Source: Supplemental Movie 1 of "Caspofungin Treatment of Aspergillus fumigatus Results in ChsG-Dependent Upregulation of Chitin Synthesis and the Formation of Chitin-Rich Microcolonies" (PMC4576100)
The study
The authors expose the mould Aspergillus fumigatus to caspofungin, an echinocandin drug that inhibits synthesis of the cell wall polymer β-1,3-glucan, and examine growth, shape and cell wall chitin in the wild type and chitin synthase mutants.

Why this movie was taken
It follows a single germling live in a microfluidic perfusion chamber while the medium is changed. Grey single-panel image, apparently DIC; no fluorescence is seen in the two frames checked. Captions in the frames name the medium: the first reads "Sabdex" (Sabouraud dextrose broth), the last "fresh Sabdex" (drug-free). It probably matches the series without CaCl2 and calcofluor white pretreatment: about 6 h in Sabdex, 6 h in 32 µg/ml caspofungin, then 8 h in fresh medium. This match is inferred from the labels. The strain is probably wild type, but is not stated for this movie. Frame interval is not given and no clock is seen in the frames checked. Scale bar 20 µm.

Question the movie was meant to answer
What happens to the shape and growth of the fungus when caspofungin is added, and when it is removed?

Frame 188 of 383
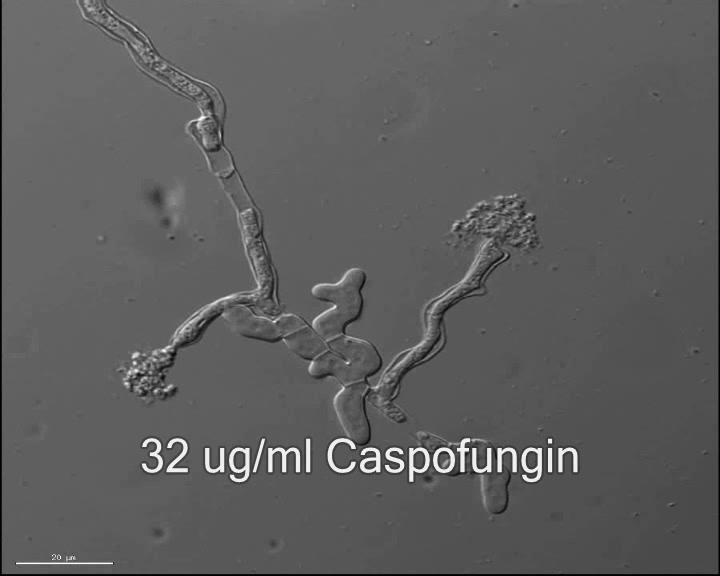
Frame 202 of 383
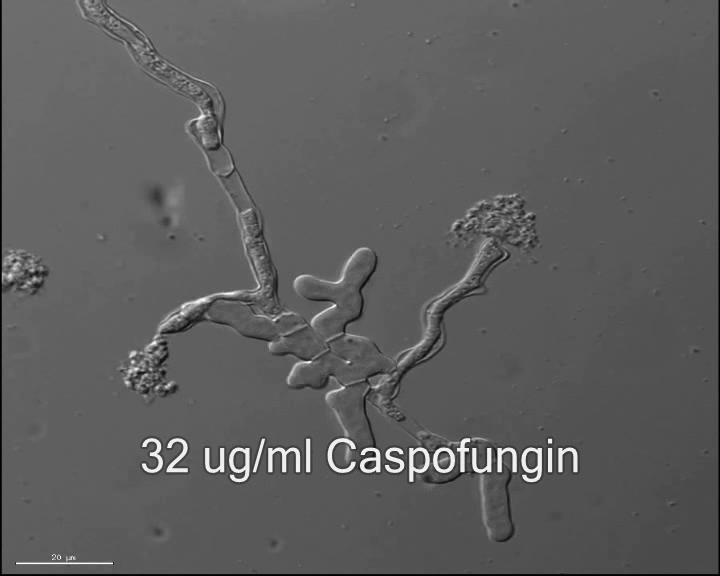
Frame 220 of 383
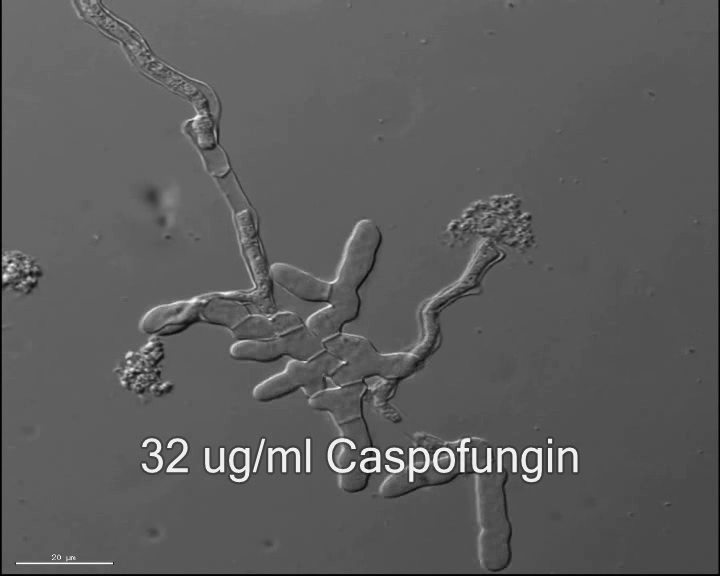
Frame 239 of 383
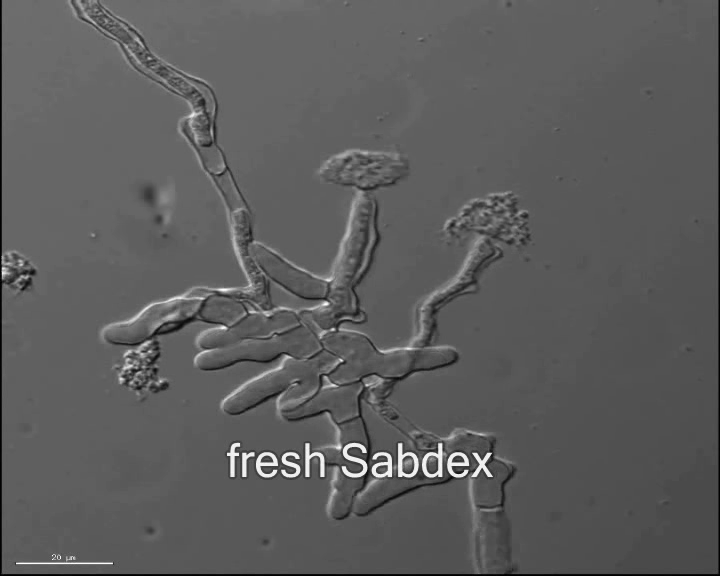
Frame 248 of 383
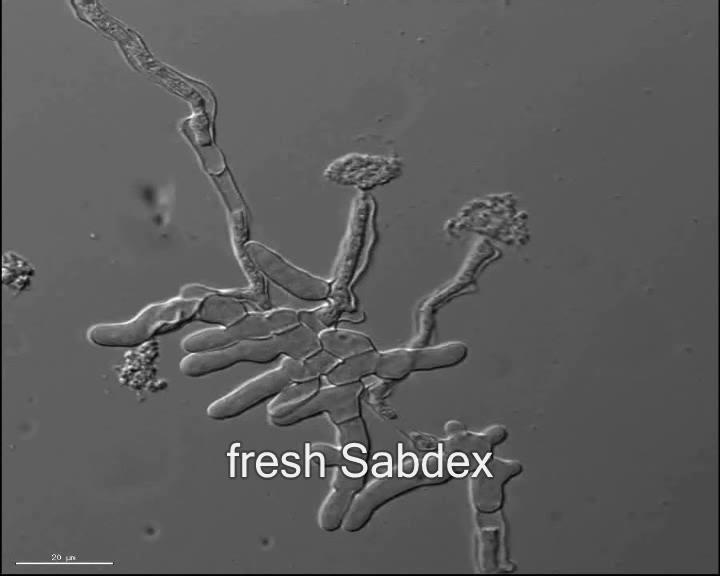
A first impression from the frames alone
A living tip emerges from the ruptured end of a dead branch after probable growth inside it. Seen: a lobe beside the septum extends along the dead branch, the shell shifts and bulges, and a smooth rounded tip then appears at the old rupture. This best fits intrahyphal growth, which the notes cite for caspofungin-treated A. fumigatus. What is new is the possibility that the old glucan-containing wall acts as a sheath supporting a weak new wall (inference). DIC overlap cannot fully exclude growth beside the shell.

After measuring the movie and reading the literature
New fungal tip passes beside a dead branch
In one drug-treated mould, a living lobe that starts outside a burst, dead branch pushes it aside and probably crosses over or under it, so its tip only seems to come out of the broken end; real growth inside dead threads is seen elsewhere in these movies and is already published.

The test that would settle this, optical sections through the overlap, cannot be run on a single-plane DIC movie. What follows rests on one event (1 of 1 claimed branch).

When caspofungin bursts hyphal tips of A. fumigatus, living compartments behind a septum may resume growth, sometimes inside the dead shell. The first reader thought such an intrahyphal tip left the ruptured end of the left dead branch at frames 197-230, sheathed by the old wall.

Seen: the lobe does not start inside the branch. At frame 148 it is a bud on the free outer wall of the living compartment next to the septum. In at least three real images its apex is in open medium, moving in row 330 from x~277 to x~254 by frame 164, and it touches the underside of the branch by 174-183. At the contact (x=215) the shell thins from 21 to 8 px and its outer edge moves about 9 px, or 2 um, at three thresholds. The dead stub beyond the septum stays granular.

Inferred: crossing above or below the shell. Between 201 and 211 the front is hidden. At 219 the tip lies beside the shell, some micrometres from the neck holding the debris; later the shell is a strip across the hypha. Real images are some 30 min apart.

Against: the outline widens at x=185 and x=210 and does not thin at x=205. My control in sm2 also weakened one argument: a hypha marked intrahyphal in Fig 1B widens its outline from 26 to 43 px and leaves the old wall as a side strip. Only the lower hypha of this movie kept a steady width, 35-41 px. So the case rests on the external origin, and I lower crossing to about 78%; piercing of the side wall from outside stays open at about 15%, true intrahyphal growth from the septum about 4%.

The phenomenon the reader named is real here, though not at this branch: the lower hypha (Fig 1A arrowhead) and sm2, where a front reaches the burst mouth by frames 27-29. It is known: the source paper reports intrahyphal growth, and PMC12884456 says such tips continue past the site of lysis.

The sheath idea is untested. This cell's branches collapsed by 316 and a sheathed sm2 hypha, bulging past its shell, burst by frame 14; two cases give no rate. I score it low: probably an overlap in projection read as emergence.

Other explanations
1) Intrahyphal growth from the septum through the lumen (first reader), about 4%. For: tip near the rupture; outline widens at x=185; sm2 look-alike strip. Against: lobe outside the shell from frame 148, dead compartment behind the septum not refilled.
2) The outside lobe pierces the shell's side wall between 201 and 211, then runs inside and out, about 15%. For: ridge on the shell at 202-210, widening at x=210, boundary at x~203-208; in sm2 (frames 22-25) a lobe leaves sideways from the sheathed hypha, so an old wall can be breached, though from inside. Against: shell moves sideways as a whole and is later a strip across the hypha. Not excluded.
3) Tip from another cell hidden behind the shell, or revival of the branch, about 3%. For: continuity hidden in overlap. Against: no other source seen.
4) Sheath protection by the old wall: not testable. This cell's two daughter branches and stem collapsed between 311 and 316, after it had passed the shell; in sm2 a sheathed inner hypha bulged beyond the shell at frame 12 and had burst by 14. Two cases, both past or at the sheath end, say nothing on burst rates.

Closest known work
Nearest: PMC12884456 (opened, passages only): A. fumigatus in caspofungin; a new tip starts at the apical septum and continues within the lysed compartment past the site of lysis, which is the event claimed here; also one hypha that branched from its basal septa outside the lysed compartment, close to what I see. Differs: no crossing of a dead shell described in those passages. PMC4576100 (source, opened): same movie and drug, intrahyphal growth in lysed hyphae, other hypha marked. PMC5610538 (not in the open collection; title only): tip lysis with regenerative intrahyphal growth. PMC11069582, PMC13321839 (abstract openings only): tip lysis. Left as new: only that one external lobe bends and passes one dead branch, of little interest.

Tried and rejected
Growth rate per frame: rejected, each real image is repeated about 9 times. Outline width as a test of inside versus outside: rejected after the sm2 control widened too. Automatic edges along branch normals after 219, and sm2 rows after lateral lobes appear: not used, neighbours enter the profile. x=220 at threshold 18 failed (6-8 px before contact). Burst rates of sheathed and exposed tips: too few sheathed tips. Searches on intrahyphal growth, regrowth and contact gave no closer open paper.

